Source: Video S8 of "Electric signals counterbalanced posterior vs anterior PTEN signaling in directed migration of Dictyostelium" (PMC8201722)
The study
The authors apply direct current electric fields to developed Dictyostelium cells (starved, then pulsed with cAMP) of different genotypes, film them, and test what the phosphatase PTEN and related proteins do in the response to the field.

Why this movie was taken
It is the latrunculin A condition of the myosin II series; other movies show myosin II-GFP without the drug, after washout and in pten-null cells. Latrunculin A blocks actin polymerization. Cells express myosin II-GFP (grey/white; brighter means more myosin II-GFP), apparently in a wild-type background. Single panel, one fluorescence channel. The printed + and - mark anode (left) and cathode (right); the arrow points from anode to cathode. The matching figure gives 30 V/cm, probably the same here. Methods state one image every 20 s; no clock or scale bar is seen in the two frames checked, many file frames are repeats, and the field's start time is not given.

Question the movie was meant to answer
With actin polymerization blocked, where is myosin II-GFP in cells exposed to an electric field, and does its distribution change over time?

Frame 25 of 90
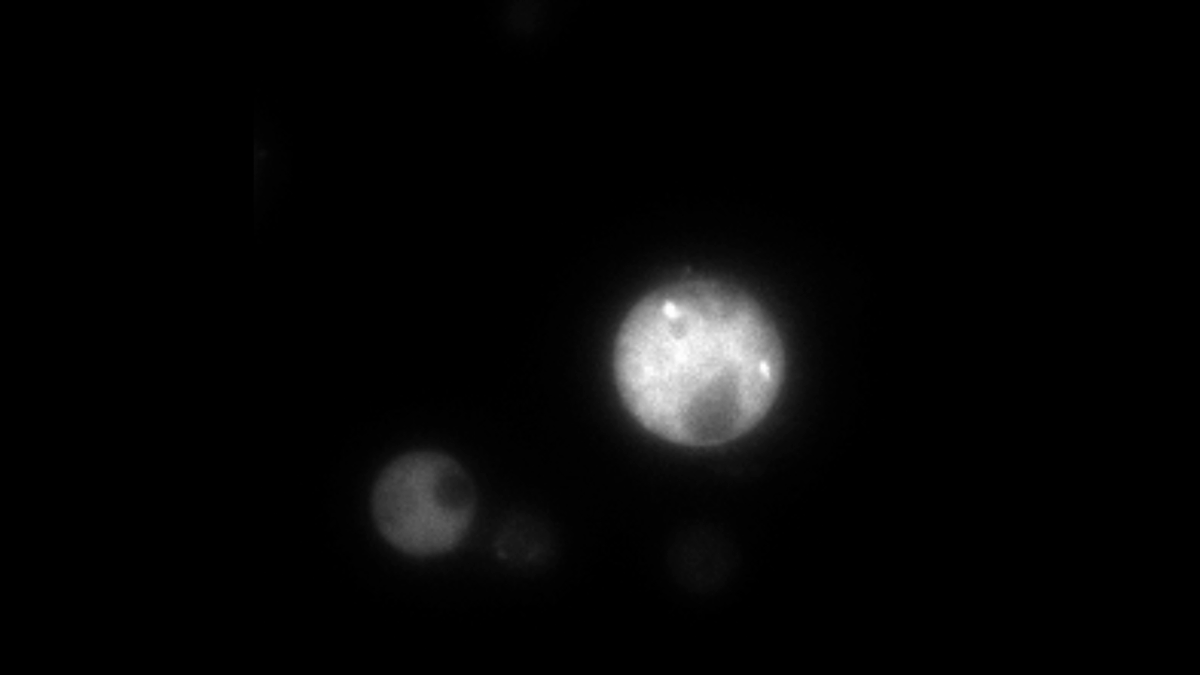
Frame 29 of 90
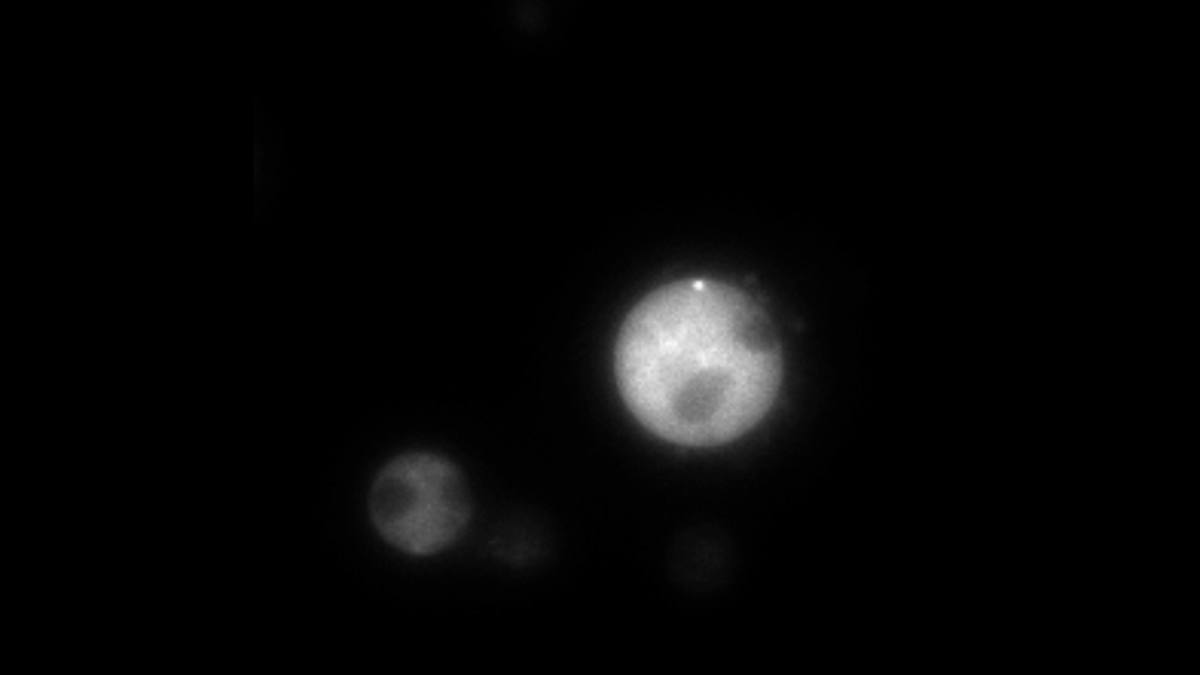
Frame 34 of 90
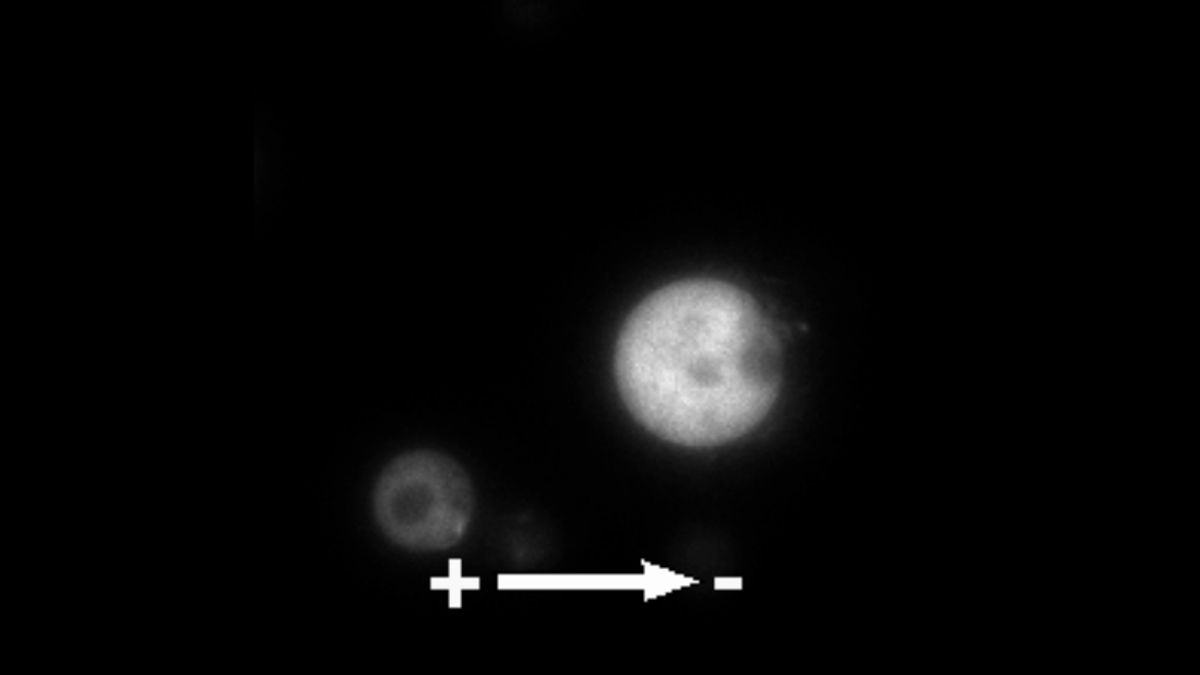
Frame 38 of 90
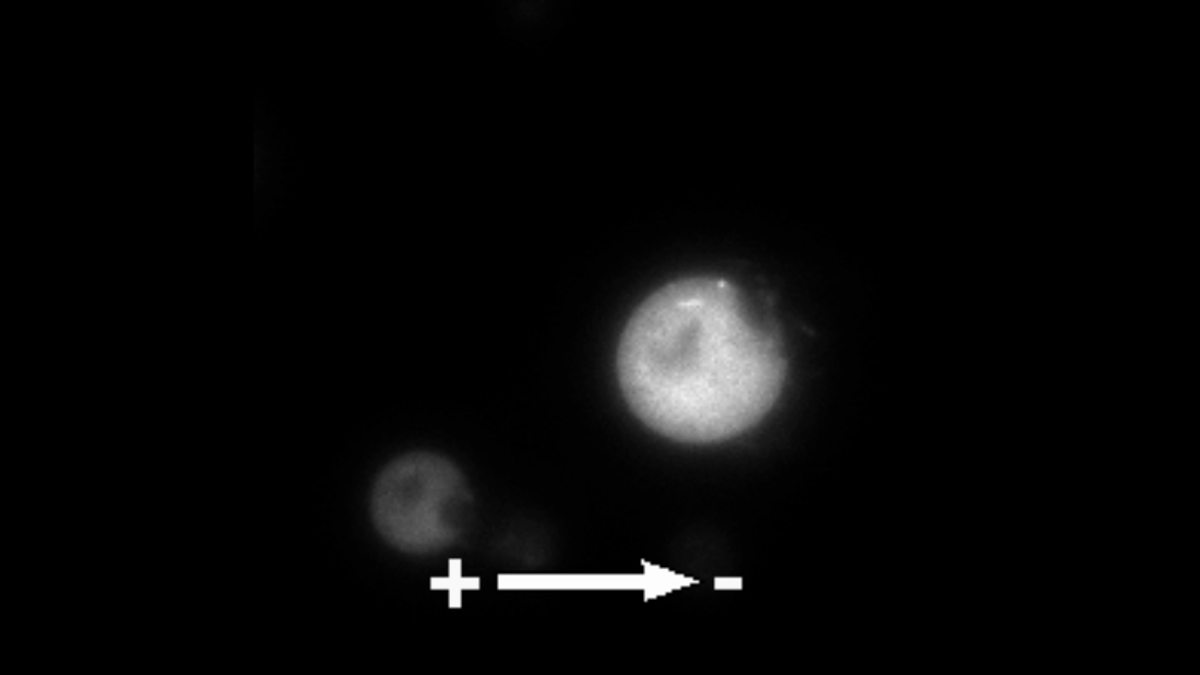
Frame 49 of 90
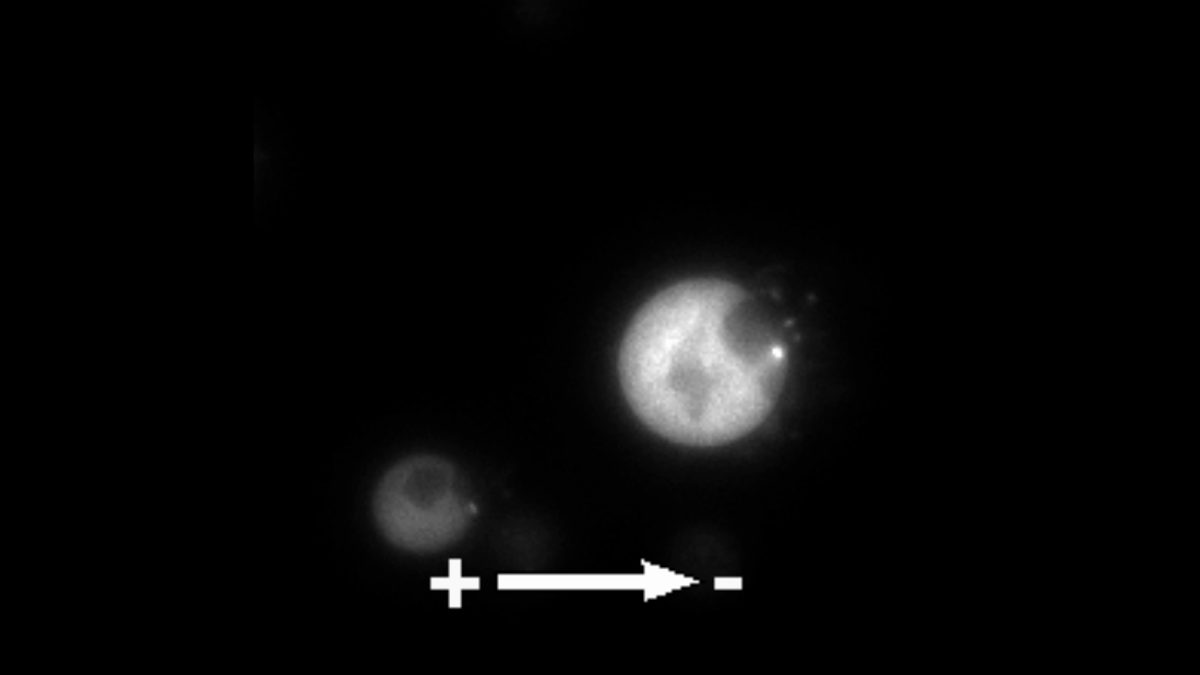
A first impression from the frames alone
Myosin-poor pockets keep reopening on the cathode side of both round, actin-depleted cells. Seen: in both cells, indentations or dim pockets open, refill and reopen, mostly facing the cathode. In the dimmer cell they stay on that side (32, 37-38, 52-56, 75-76, 85) while the probable nucleus moves around inside. In the brighter cell they range from the top to the cathode edge; exceptions are upper anode-facing at 9 and top or slightly anode-side at 75-80. Inference: the cells have lost the usual myosin II rear, yet some axis may remain in the membrane, in membrane-cortex attachment, or in contractile-vacuole position. A physical field effect on a weakened surface is an alternative to signalling. Two cells and no field reversal make the cause weak.

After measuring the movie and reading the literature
Dark pockets gather on cells' cathode-facing side
In two amoebae rounded up by an actin-blocking drug in an electric field, dark pockets lacking the fluorescent motor protein mostly reopen on the half facing the negative electrode, but with no field-off or reversed-field movie of such cells the cause, including chance, is untested.

The tests that would establish a cause, namely LatA cells with the field off or reversed, flow tracers, and a vacuole marker, are absent from the movies I opened and could not be run. What follows is a confirmed location in two cells and an untested cause.

With actin blocked, these Dictyostelium cells become spheres and lose their myosin II-rich rear. Pockets poor in myosin II-GFP nevertheless open, refill and reopen. After removing repeats (39 distinct images), a rim measurement puts them in the cathode half in 25 of 26 images for the dim cell (mean +13 degrees) and 25 of 30 for the bright cell (mean +48 degrees) at frames 20-85. Three calls may be the nucleus; excluding the clear ones gives 25 of 25 and 24 of 29. The first nine images show no cathode bias (5 of 11 deficits). The bright cell's axis is oblique and shifts to the top late on. Serial images are not independent: N is two cells.

Outside the bright cell, particles or threads also lie cathode-side, in 27 of 30 images against 0 of 30 on the anode side. This suggests drag by the field or by ordinary flow on a weakly supported surface, which I prefer at about 40%. Several results go against it. In the PTEN-GFP LatA movie one of three cells agrees, with shallow deficits near noise; one is mixed (13 of 20) and one disagrees (1 of 5). That first cell's external blob moves from anode side (6 of 6) to cathode side (17 of 17), but its dark areas were cathode-side throughout, so the two do not move together. A second cell's late external bumps are anode-side (4 of 4). One PHCrac LatA cell in Figure S1I has its notch on the anode side. Chance persistence in two cells stays at about 35%.

Retained signalling polarity is possible because the paper shows a PIP3 marker staying cathodal in LatA. Yet the nearest known work, PMC9344532, reports contractile vacuoles at the rear even without actin, which predicts the anode side. In the washout movie, apparently the same cells, one cell's dark vacuole is at the anode-side rear after recovery, judged by eye.

The source paper neither mentions nor plots the pockets (Fig. 2-5, S1 and text), and searches found no report. New is only this: cathode-side pockets in two actin-depleted cells in a field.

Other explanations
(1) Chance persistence of one site per cell, about 35%: N = 2 cells sharing a half-plane is not improbable. For: S5 cells disagree (1 clear, 1 mixed, 1 none), slow angular drift. Against: repeated closing and reopening, sometimes two pockets at once (bright 74-76), similar onset. Test needed: many cells, no field; cannot be run here.
(2) Retained signalling polarity, about 20%: a PIP3 marker stays cathodal in LatA (source Fig. 5c, S1). Against: the S1I cell's notch is opposite its PHCrac crescent (1 cell), and contractile vacuoles are reported at the rear even without actin (PMC9344532), which predicts the anode side. Test needed: PHCrac and membrane marker together; not available.
(3) Imaging artefact or local neighbour effect, about 5%: noise and repeated frames rejected; the nucleus explains a few calls (above). A static faint neighbour lies at roughly -31 deg from the dim cell (my estimate from image positions) and could affect that cell only.

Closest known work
Nearest: PMC9344532 (opened at keywords; review): the contractile vacuole goes to the rear, the low side of a cAMP gradient, even in cells lacking an actin cytoskeleton. Same: actin-independent placement on an axis. Left as new: pockets in an electric field, in 2 cells, on the opposite (cathode, normally front) side; vacuole identity unproven.
PMC8201722 (source, opened): PIP3 marker cathodal in LatA. Same: actin-independent axis. Differs: a signalling marker, not pockets.
PMC8942472 (opened at keywords): cortical waves steered to the cathode; cites work on electro-osmosis of surface molecules; the passages returned show no LatA pockets.
Title/abstract only: PMC7262877 (contractile vacuole size in cpnA mutants), PMC9037949 (cortex rupture and blebs), PMC4749172 (electrotaxis of blebbing carcinoma cells); none is about inward pockets in a field.

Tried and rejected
Repeated frames removed. Noise: the same measurement gave few deep deficits in frames 1-18 and found the visible notches. Nucleus: explains dim 27, bright 25, perhaps dim 25 and some early calls; it does not explain images where both bodies are seen. My earlier statement that the nucleus is always shallower, and the 15-30% depth figure, are withdrawn. Blebs: pockets lie inside the fitted circle. S5 as a clean replication: rejected (1 of 3 cells, shallow). BL bump readings near 90 deg in S5 are probably a neighbour's glow; ML's late bumps (4 of 4 anode-side) could be too, but are counted against. S9 as independent: rejected. No p-value: serial images of two cells.

